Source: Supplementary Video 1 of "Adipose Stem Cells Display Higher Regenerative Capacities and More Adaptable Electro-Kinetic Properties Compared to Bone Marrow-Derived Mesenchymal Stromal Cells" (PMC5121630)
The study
The authors compare rat adipose stem cells (ASCs) and bone marrow mesenchymal stromal cells (BM-MSCs) in culture, in a rat ischemic hind limb, and in electric fields on a microfluidic platform built on a printed circuit board.

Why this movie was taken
It is the ASC recording of the traveling-wave test; a companion movie shows BM-MSCs. Cells in suspension were pipetted onto a microelectrode array (electrodes 150 µm wide, 150 µm apart) and sealed under a chamber. Square waves shifted by 90° from one electrode to the next, 10 V peak to peak, 8 MHz, create a traveling electric field. No fluorescent marker is described; the view is through a microscope with a video camera, single panel. The paper does not say whether the bright or dark stripes are the electrodes, nor the planned travel direction in this view. No clock is printed. The printed scale bar reads 500 µm, which seems hard to reconcile with the stated electrode size. The coloured corner icons are screen overlays.

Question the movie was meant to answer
Do ASCs move in the traveling field, and if so, in which direction and how fast over time?

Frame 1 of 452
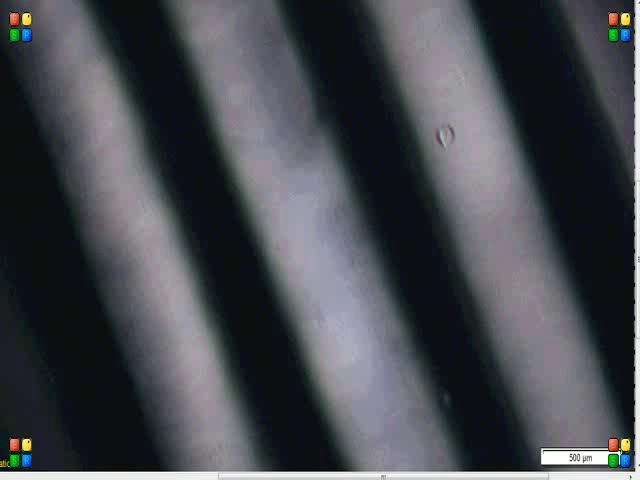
The cell being tested is a rat adipose stem cell, a stromal cell that normally adheres and spreads but here has been detached and suspended. With no substrate to crawl on, any quick movement would have to be imposed on it by the field or fluid. An intact cell is a conductive cytoplasm wrapped in a thin insulating membrane. At low frequency the membrane screens the interior; by 8 MHz current probably passes it capacitively, so the response also depends on cytoplasmic conductivity and on the medium. The induced dipole lags the travelling field, and that lag can push the cell along the array, with or against the wave, while uneven field strength pulls it toward electrode edges or repels it. The test therefore reads the cell's electrical make-up through its motion.

At the start, one rounded, refractile body, probably a single ASC, lies over a bright stripe near its edge, with no spread lamella, as expected for a suspended cell. A fainter body beside a dark stripe may be another cell or debris. If each stripe is about 150 µm wide, the main body is roughly 30–40 µm, large but plausible; the printed bar would make it over 100 µm, unlikely for one cell. One frame cannot show whether the field is on, whether the cell is moving, or whether it is alive.

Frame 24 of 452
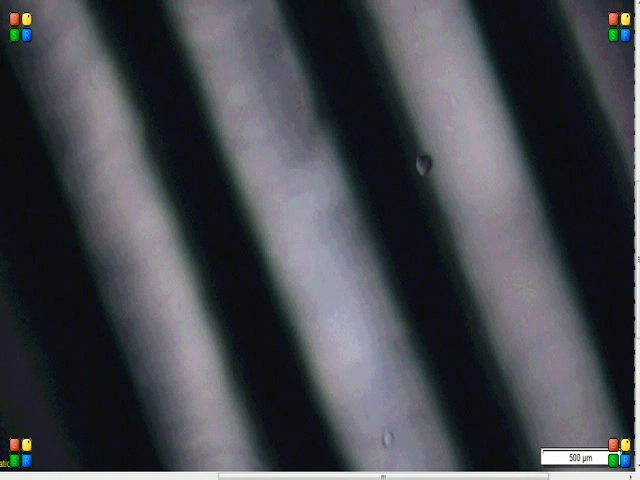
The suspended ASC is being carried bodily across the array, from over the bright stripe to its boundary with the neighbouring dark stripe. It keeps its compact outline and extends no lamella while moving, so this is transport rather than crawling. The fainter body moves the same way, from the dark stripe well into the next bright one; it is therefore a free particle or smaller cell, not fixed debris. The stripes stay still, ruling out stage drift.

Taking a bright stripe as about 150 µm, the ASC travels roughly 45 µm across the stripes and the second body nearly three times that. Yet both slip a similar 30 µm or so along them, suggesting a shared fluid drift. The unequal cross-stripe travel could reflect travelling-wave force, which varies with size, dielectric properties and height above the electrodes. However, the smaller body is the faster one, the reverse of what size alone predicts for that force, so sheared flow, with the two bodies at different heights, fits at least as well. Without a field-off comparison or clock, neither cause nor speed is settled.

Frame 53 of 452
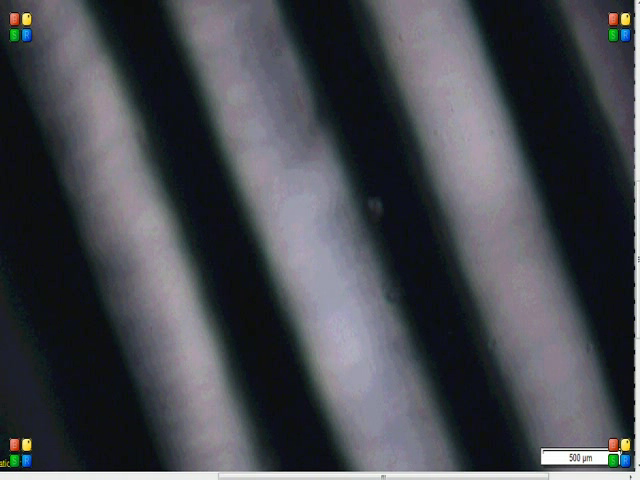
The ASC is still being carried across the array, and faster than before: it crosses almost the whole dark stripe and reaches the edge of the next bright one. On the 150 µm stripe scale it travels about 100 µm across and 40 µm along the stripes, roughly 1.7 times its previous average pace per frame. Within the dark stripe itself the pace is nearly even. It stays compact with no lamella, so the transport remains passive. Its dimness is mostly the dark background and says nothing about viability.

The second body keeps the same heading and leaves the view after nearing its own stripe's far edge, so the ASC is not moving alone.

Field strength changes near electrode edges, so dielectrophoretic attraction could add to travelling-wave force as the cell approaches the boundary. The even pace from one edge to the other gives no sign of a strong pull there. The ASC is only now approaching the pace that the second body already had at the start, so a slow change of height into faster fluid is a simple explanation, though a changing drive remains possible.

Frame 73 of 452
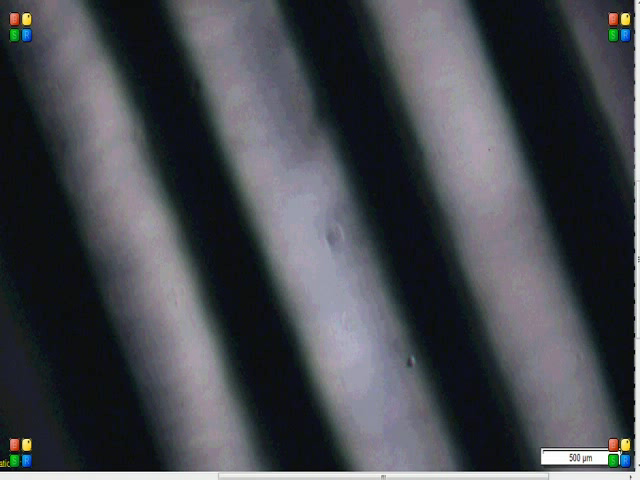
The suspended ASC keeps travelling across the array and is not captured at the electrode boundary. It passes from the dark stripe into the next bright one, moving about 90 µm across and 25 µm along the stripes on the 150 µm scale. Strong dielectrophoretic trapping at this edge is therefore unlikely. It stays compact with no lamella; its clearer oval outline partly reflects the brighter background.

The ASC hardly moves, jumps, pauses again and then resumes. A faint neighbour makes similar steps, and a smaller body that emerges from the dark stripe shares the later pause and advance. The whole view holds unchanged during these pauses, so they are stalls of the recording. Averaged over the stalls, its pace per frame still rises by roughly a quarter, so the gradual acceleration is probably real if playback is even.

The smaller body's nearly equal displacement favours shared fluid flow, because travelling-wave force on a particle normally depends strongly on its size. That flow could be passive drift or, possibly, field-driven electrothermal streaming. Direct force on the ASC remains possible.

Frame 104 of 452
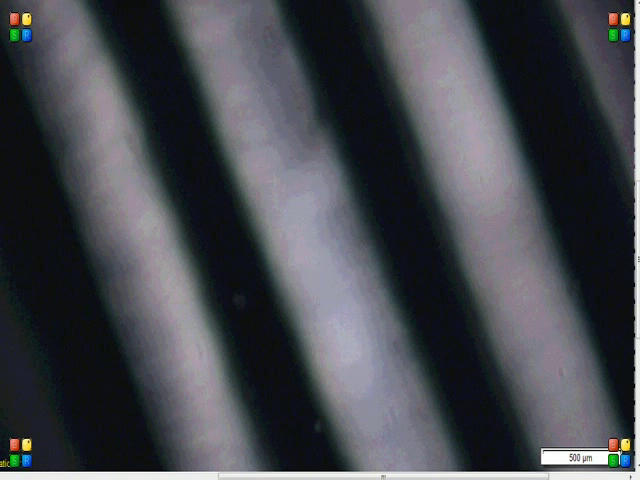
The suspended ASC is still carried passively in the same direction, past another stripe boundary without being captured. On the 150 µm scale it travels about 170 µm across the array and 40 µm along the stripes, ending near the middle of the next dark stripe. It stays compact, and its fading there is mainly loss of background light.

The much smaller body matches the ASC's displacement within a few percent in both directions. Travelling-wave speed should scale roughly with radius squared for particles of similar electrical properties, so this match strengthens the case that moving fluid carries both. The flow could still be field-driven, or simply leftover drift.

Both stop together briefly, then resume in nearly equal steps. Simultaneous stopping fits a stalled recording better than two bodies being trapped and released. Otherwise the ASC's pace hardly changes from bright stripe to boundary to dark stripe, so edge attraction, suggested earlier, contributes little visible motion here.

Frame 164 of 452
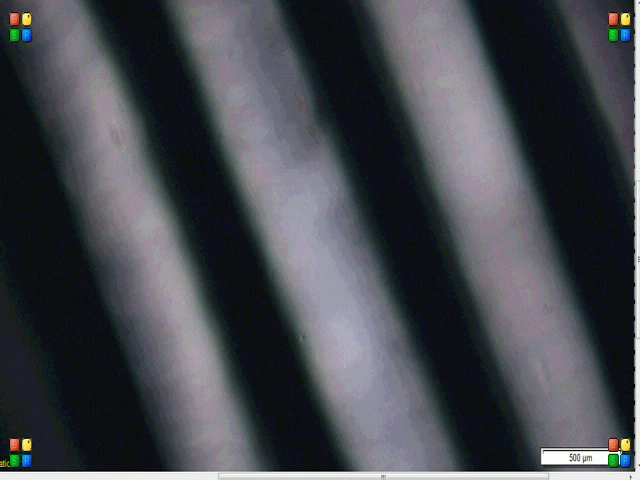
The suspended ASC continues as passive cargo, crossing a complete bright stripe without being held at either edge. Between frames 104 and 134 it covers about 190 µm across the array and 25 µm along the stripes, on the 150 µm scale. It then enters the next dark stripe and is no longer visible. It could still be moving there or could have stopped, so its later absence is not evidence of capture. Mid-stripe it is a compact body roughly 30 µm across with a bright rim and no lamella. That fits an intact suspended cell but does not prove viability.

The much smaller companion matches the ASC's steps until it is lost near the view's edge. Another speck then crosses in the same direction at about the same rate, adding support for shared flow. Faint elongated marks creep far more slowly; if they are out-of-focus bodies at other depths, flow speed probably varies with height, but their identity is uncertain.

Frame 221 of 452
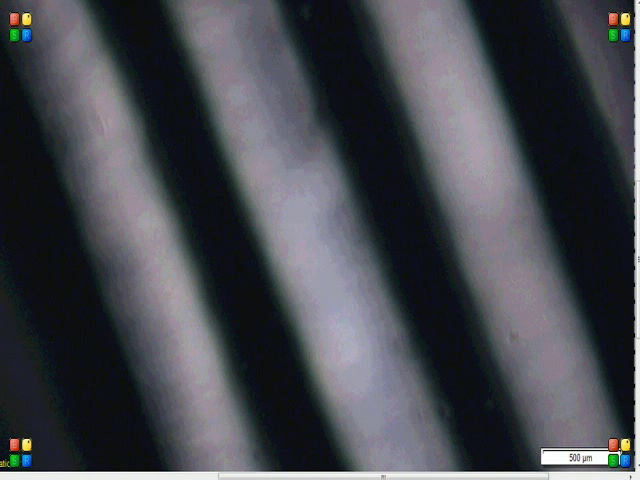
No single motion now describes the suspension: the tracked ASC has not reappeared, and the remaining bodies move at different rates and, in one case, in the opposite direction. A small body in the third bright stripe drifts about 70–75 µm across the array and 25 µm along it, on the 150 µm scale, at roughly a fifth of the ASC's last pace per frame. An elongated mark in the same stripe covers about 110 µm and passes into the dark stripe, becoming more compact as it goes, so it is a free body, probably tumbling or changing height.

Another body travels backwards. It appears after frame 190 in the second bright stripe as a large, pale, blurred patch and retraces the ASCs' path the other way for about 140 µm. It contracts into a smaller, sharper body as it slows almost to a halt at the boundary with the dark stripe. Bodies in the next bright stripe keep their forward drift meanwhile, so the drive has not simply reversed everywhere. Blur that clears as the motion dies suggests a body sinking or rising from a layer of opposite flow, as expected of circulating fluid in a sealed chamber. Travelling-wave force of opposite sign on a body with different electrical properties is possible but would not explain the slowing and the change of focus together. None of these bodies can be identified securely as an ASC.

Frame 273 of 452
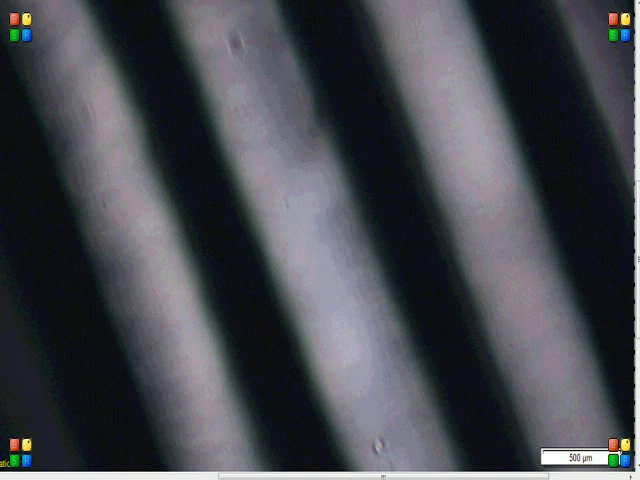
Suspended cells are again being carried across the array in the ASC's earlier direction, but more slowly and not at every depth. A compact, refractile body, large enough to be an ASC, leaves the dark stripe and crosses most of the second bright one, about 115 µm across and only 10 µm along the stripes, at roughly 0.4 of the tracked ASC's last pace per frame.

Near the far end of the same stripe, the body that had been travelling backwards completes a U-turn: it rests at the boundary until about frame 231, sharpens into a bright-rimmed body, and then crosses back over about 110–130 µm, gathering pace, while a companion from the dark stripe gains on it. The hold is therefore better read as the turning point between two opposed layers of flow than as edge capture. Two further blurred bodies run backwards, one from the first bright stripe into the neighbouring dark stripe (frames 239–251), faster than any forward body so far, the other slowing beside the second bright stripe.

Forward motion of sharp bodies and backward motion of blurred ones fits fluid circulating between floor and lid better than one force on all cells. Electrothermal streaming is known to form vortices above electrode arrays (PMC6413218), but without a field-off period its source here remains unproven.

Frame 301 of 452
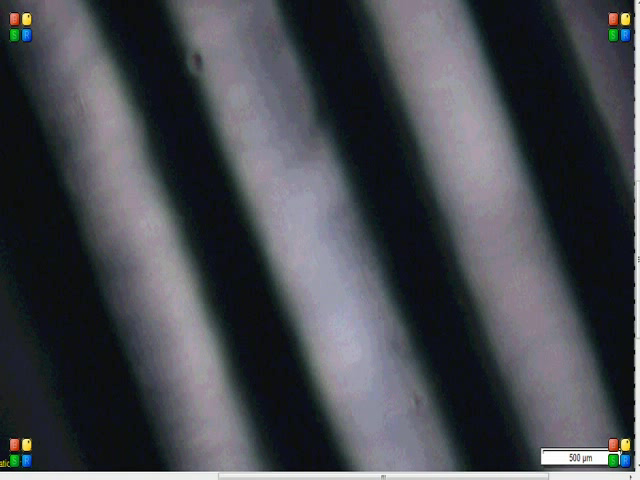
The ASC-sized body keeps moving across the array as a passive, compact particle, travelling about 70 µm from within the bright stripe onto its far boundary, with almost no shift along the stripes. Its average pace per frame is close to that of the last interval, and it shows no slowing at the edge, so this boundary is not capturing it so far. Its darker core and bright rim there could reflect a change in height or merely oblique edge light.

Meanwhile another blurred body runs the opposite way. It enters the second bright stripe from the ASC's destination side at about frame 278, covers roughly 175 µm backwards at about three times the ASC's pace, and becomes smaller and sharper until it reaches the next dark stripe. The stripes do not move, so two opposed streams are present at once, probably at different heights.

The smaller bright-rimmed body moves nearly twice as fast as the ASC-sized one in the same direction, then leaves the view, while a faint body emerging from the dark stripe follows more slowly. The smaller body outrunning the larger one is the opposite of what size alone predicts for travelling-wave force. Layered, circulating flow accounts for both the unequal speeds and the counter-moving body; different electrical properties may add to it. Whether the field drives that flow is not shown.

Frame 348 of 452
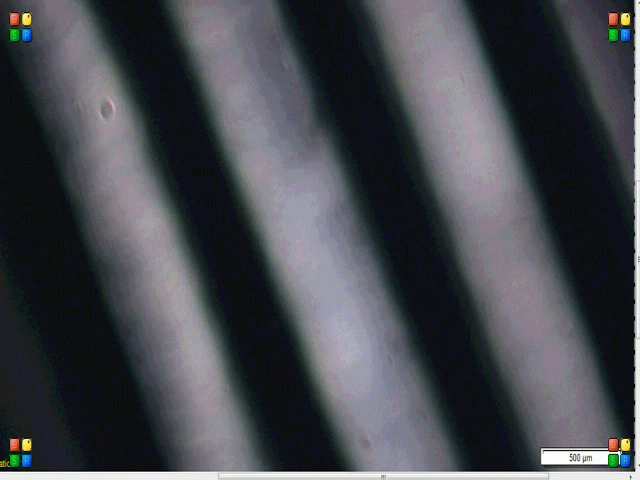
The ASC-sized body is still carried passively across the array, leaving the boundary, crossing the whole dark stripe and reaching the middle of the next bright one. It covers about 160–170 µm across and 20 µm along the stripes, on the 150 µm scale, roughly 1.4 times its previous average pace per frame. It remains faintly visible in the dark stripe and never stops there, so neither edge captures it. It emerges as a compact oval, about 20 by 30 µm, with no lamella. The stripes stay put, confirming that the body moves relative to the surface. An elongated mark beside it, which earlier crept slowly across this stripe, has now almost stopped; it may have settled or lie in nearly still fluid, and the ASC-sized body passes close by without being held.

A small body in the middle bright stripe drifts the same way at about two-thirds the pace, while another, seen briefly farther along the ASC's destination stripe, roughly matches it. Size therefore does not simply set speed, which fits flow varying with height or differing electrical properties. Uneven video timing may exaggerate single steps, but not the average rise in pace; field drive remains plausible but unproven.

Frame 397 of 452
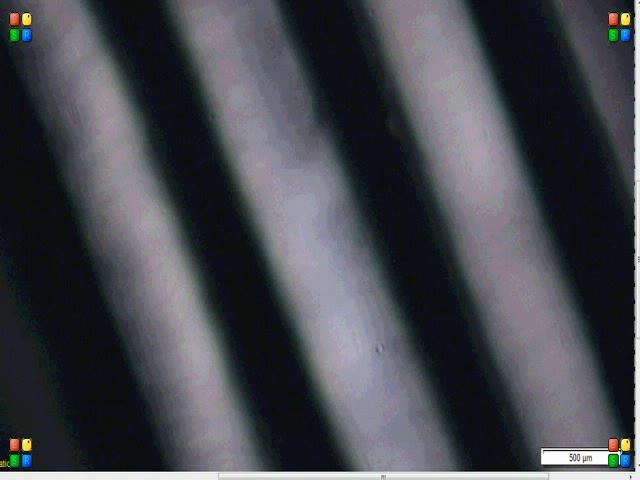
The ASC-sized body keeps its cross-array heading, covering about 115 µm on the 150 µm scale with almost no along-stripe shift, before fading into the next dark stripe at about frame 385. Its pace per frame is slightly below the last interval's. Its outline blurs while still over the bright stripe, so it probably changed height, perhaps through vertical force or circulating flow. Its disappearance is not evidence of capture.

A smaller refractile body leaves a dark stripe and enters the middle bright one at roughly 1.3 times that pace. A larger, paler ring-like body farther along the ASC's stripe moves faster still. Size again fails to order the speeds.

The telling exception is a faint elongated body that slips about 100 µm along the third bright stripe with almost no cross-array travel. Uniform drift cannot explain both headings. It may lie at the depth where forward and backward streams cancel, feel little cross-array force, or be confined across the stripe. Its identity and depth are unknown, so it cannot by itself separate selective field drive from layered flow.

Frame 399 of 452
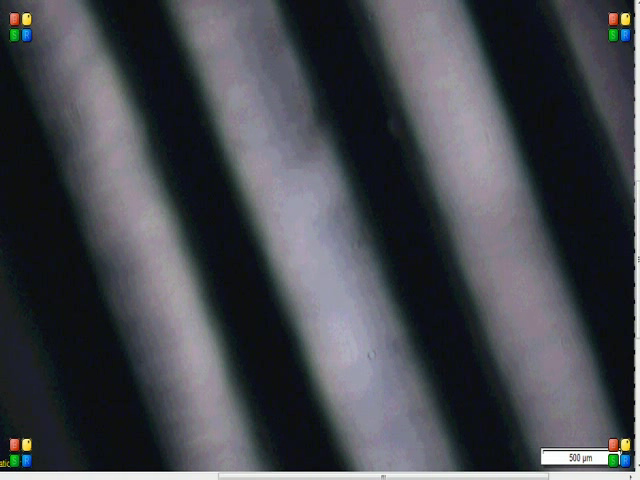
The smaller refractile body is still being carried passively across the middle bright stripe, in the same heading as the ASCs tracked earlier. It moves about 14 µm across and 3–5 µm along the stripes on the 150 µm scale, keeping its compact outline, roughly 10–15 µm wide, with no lamella. It is therefore a small suspended cell or a cell fragment, and cannot be securely called an ASC.

All of this movement occurs in one step, and the body then holds its position. A real particle in viscous medium would stop almost at once if the drive ceased, so a brief interruption of field or flow is possible. A repeated video frame is simpler, given the earlier synchronous stalls. Such a short interval gives no dependable speed.

A faint mark in the neighbouring dark stripe does not visibly shift, so it may be attached material rather than a suspended cell. Nothing here separates direct travelling-wave force from field-driven flow.

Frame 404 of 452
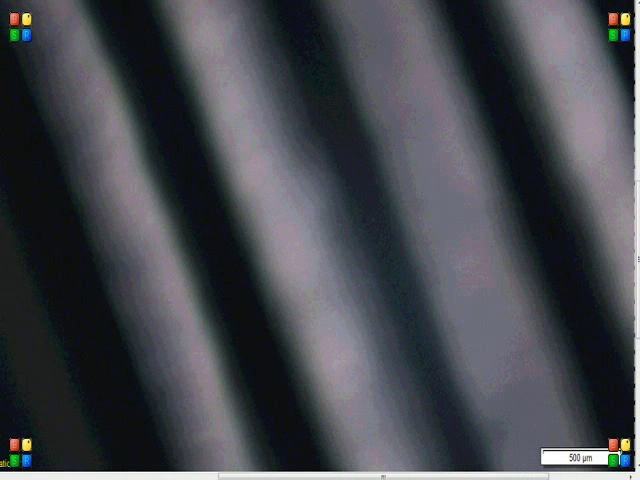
No cell response can be read here, because the view of the array itself changes. The stripes blur and lie closer together: the first bright stripe, on the side toward which the cells travel, barely moves, while the second and, still more, those on the side they come from are displaced toward it. Field forces act on suspended cells and fluid and would not rearrange fixed electrodes this way. A plain sideways stage shift would move all stripes equally, so a change in focus or optics, a cut in the recording, or a bubble or liquid surface bending the light is more likely.

The small refractile body held its place just before the change and is no longer identifiable afterwards, nor are the fainter marks nearby. Its loss therefore shows neither capture, lysis nor escape. Any disturbance of the chamber could also start new flow, so later motion should not be joined to earlier tracks or converted with the same 150 µm scale without rechecking; the stripe spacing was already somewhat uneven before this change, making my earlier distances approximate.

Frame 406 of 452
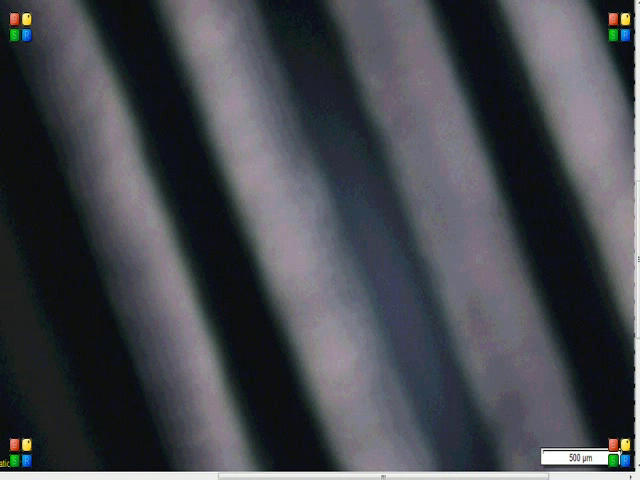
The suspended cells still give no readable response, because none can be identified while the optical path over the array is settling. The view first holds unchanged and then updates in one step: the stripe edges, wavy before, become straighter and somewhat sharper, and the middle dark stripe turns paler along much of its length. Fixed electrodes cannot reshape like this, so a refocus or a moving liquid surface or bubble remains likely. Because the new stripe layout persists, a single corrupted frame is less likely.

Two dim, soft-edged patches become visible in the bright stripe beyond that dark one. They could be out-of-focus cells, marks on the surface or uneven lighting. Appearing with the sharper view, they are not evidence that cells arrived or were captured there. If liquid was disturbed, the ASCs may now be in a different flow, so later motion would need a fresh baseline before being attributed to the travelling field.

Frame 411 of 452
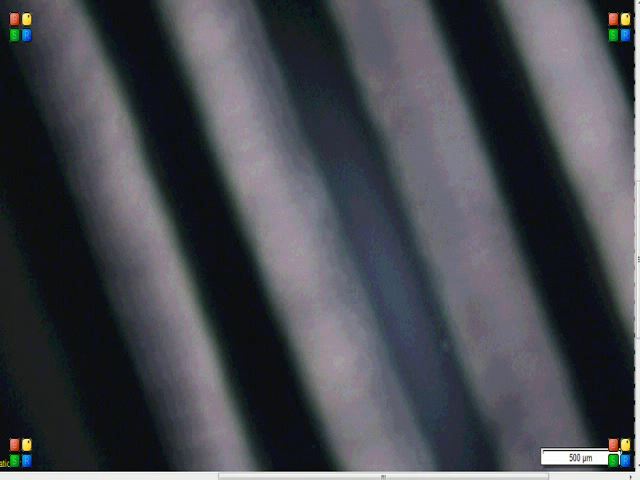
The suspended cells still give no readable response, as the optical path over the array continues to settle. The view holds almost unchanged and then updates in a single step. The middle dark stripe's edges sharpen, and its pale zone, now brighter, lies farther along the stripe. The other stripes barely shift, so this local change fits a liquid surface or bubble still relaxing better than a uniform refocus, although neither is proven.

The two soft patches in the neighbouring bright stripe keep their places through this update. They are therefore more likely surface marks, attached material or uneven lighting than freely drifting cells, though one step is a short test. A tiny speck becomes visible at that stripe's boundary with the pale dark stripe. It is too small and faint to call an ASC, and appearing as the view sharpens, it cannot show arrival or edge capture.

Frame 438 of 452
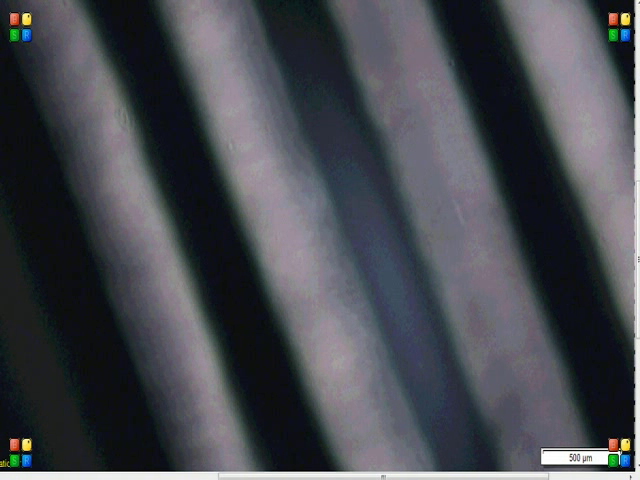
Passive transport of suspended material is readable again now that the optical path has steadied. A small bright-rimmed body, perhaps a small cell or fragment and too faint to call an ASC, drifts across the second bright stripe by roughly half its width, ending near the far boundary. It extends no lamella. It takes the earlier ASCs' cross-array heading with little along-stripe slip, so whatever drives this motion survived or resumed after the disturbance. Somewhat more of the displacement comes after frame 425, though uneven updates make any acceleration unreliable.

The tiny speck that lay at the edge of the pale dark stripe leaves it and moves the same way, well into that stripe, at roughly half the first body's pace; it was free, not trapped at the electrode edge. A thin streak in the third bright stripe also creeps slowly in this heading. The hatch-like mark at the first stripe's edge and the two soft patches hold still, so neither stage drift nor the earlier warping explains the motion, and the patches are probably attached material or uneven lighting.

Three bodies sharing a heading at three speeds suit flow that varies with height, possibly field-driven, though travelling-wave force or residual flow remains possible without a field-off control.

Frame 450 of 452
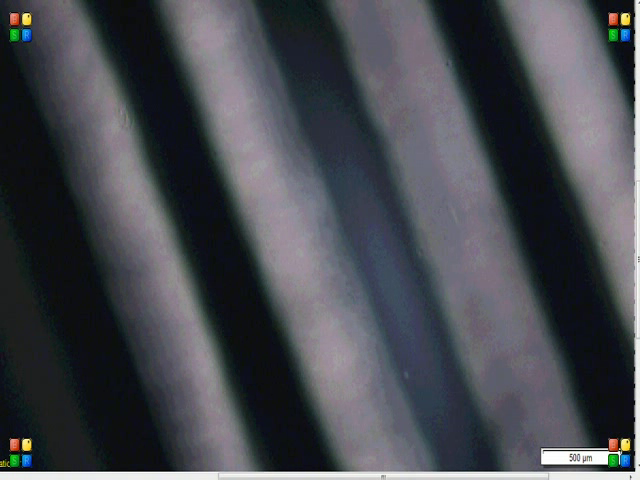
Passive transport across the array continues: the tiny speck that left the pale dark stripe's far edge keeps the earlier ASCs' cross-array heading and nears the boundary with the second bright stripe. It travels roughly a fifth of a bright stripe's width, with only a small slip along the stripe. It is far too small to call an ASC and is more likely a fragment or other particle. It becomes brighter and more distinct as it goes, perhaps by changing height into focus. Its displacement comes in steps, with identical positions between some frames, so single steps cannot yield a speed.

The small body near the edge of the second bright stripe is no longer visible; it probably entered the darkness next to it, but that is not shown. The hatch-like mark and soft patches stay essentially in place.

Motion of so small a particle favours moving fluid, because direct travelling-wave force weakens steeply with size. Field-driven flow would also fit. The movie therefore supports transport of ASC-sized bodies in one direction, within fluid that at other depths ran the opposite way earlier, but it cannot settle the cause or true speed.

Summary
Suspended rat ASCs were carried passively across the electrode array, rounded and without lamellae. In principle, the 8 MHz field polarises membrane and cytoplasm, and the lag of the induced dipole behind the travelling wave pushes the cell along the array (PMC7143223). Field-driven fluid could carry it too.

The first probable ASC moved from the third bright stripe past the second and across the first (frames 1–134), just over two stripe periods, about 620–650 µm if a period is 300 µm, then was lost in darkness. Smaller bodies matched its steps in frames 73–134, suggesting shared flow. In frames 190–231 a blurred body travelled backwards, sharpened, stopped, and then turned round to follow the original heading (to frame 273). Other blurred bodies also ran backwards (frames 239–299). Meanwhile a second ASC-sized body took the original heading (frames 221–385), slower and with less along-stripe slip, crossing boundaries uncaptured. From frame 404 the view itself warped, probably through optics or liquid disturbance, interrupting tracking. Small particles again moved in the original heading in frames 411–450.

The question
The movie answers this partly. ASC-sized bodies do move, repeatedly in one direction across the stripes, from the third bright stripe toward the first (frames 1–134 and 221–385). Average pace was roughly 2 µm per frame at first, rising to about 6 by frames 73–134; the second body made about 2.5–3.5. The recording stalls, but its average refresh rate is steady, so the rise is probably real if playback is even. Without a clock these values cannot become speeds, and they rest on an assumed stripe spacing. The wave direction is not shown, so movement with or against it is unknown. Small bodies sharing the motion and blurred ones moving backwards point to layered, circulating fluid as a major carrier. With no field-off period, whether the field drives that fluid, or also pushes the cells directly, is unresolved.

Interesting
1. ASC-sized bodies crossed stripe edges without being held (frames 53–134, 273–348). Human adipose stromal cells show attraction to high field that peaks at 0.1–1 MHz and declines above (PMC12029641), so weak edge attraction at 8 MHz is plausible; repulsion holding cells above the surface, or flow overpowering the force, could also explain it. I am confident of the crossings, not the cause. A frequency sweep with height measurement would test it, alongside electrorotation to estimate membrane capacitance and cytoplasmic conductivity.

2. One body made a U-turn (frames 190–273), and size did not order speed: a much smaller body matched the first ASC (frames 73–104), and another outran the second (273–301). Blur clearing as the backward motion died suggests opposed streams at different heights, as in electrothermal or leftover circulation; good confidence in the U-turn, moderate in the explanation. Reversing the phase sequence, switching the field off and adding tracer beads at known heights would separate them.

3. One elongated body slipped along its stripe with little cross-array travel (348–397). It could be a dead cell, debris or a body in a layer between the two streams; low confidence in identity. Viability and membrane-integrity dyes, with tracking in depth, could show whether damaged cells respond differently.

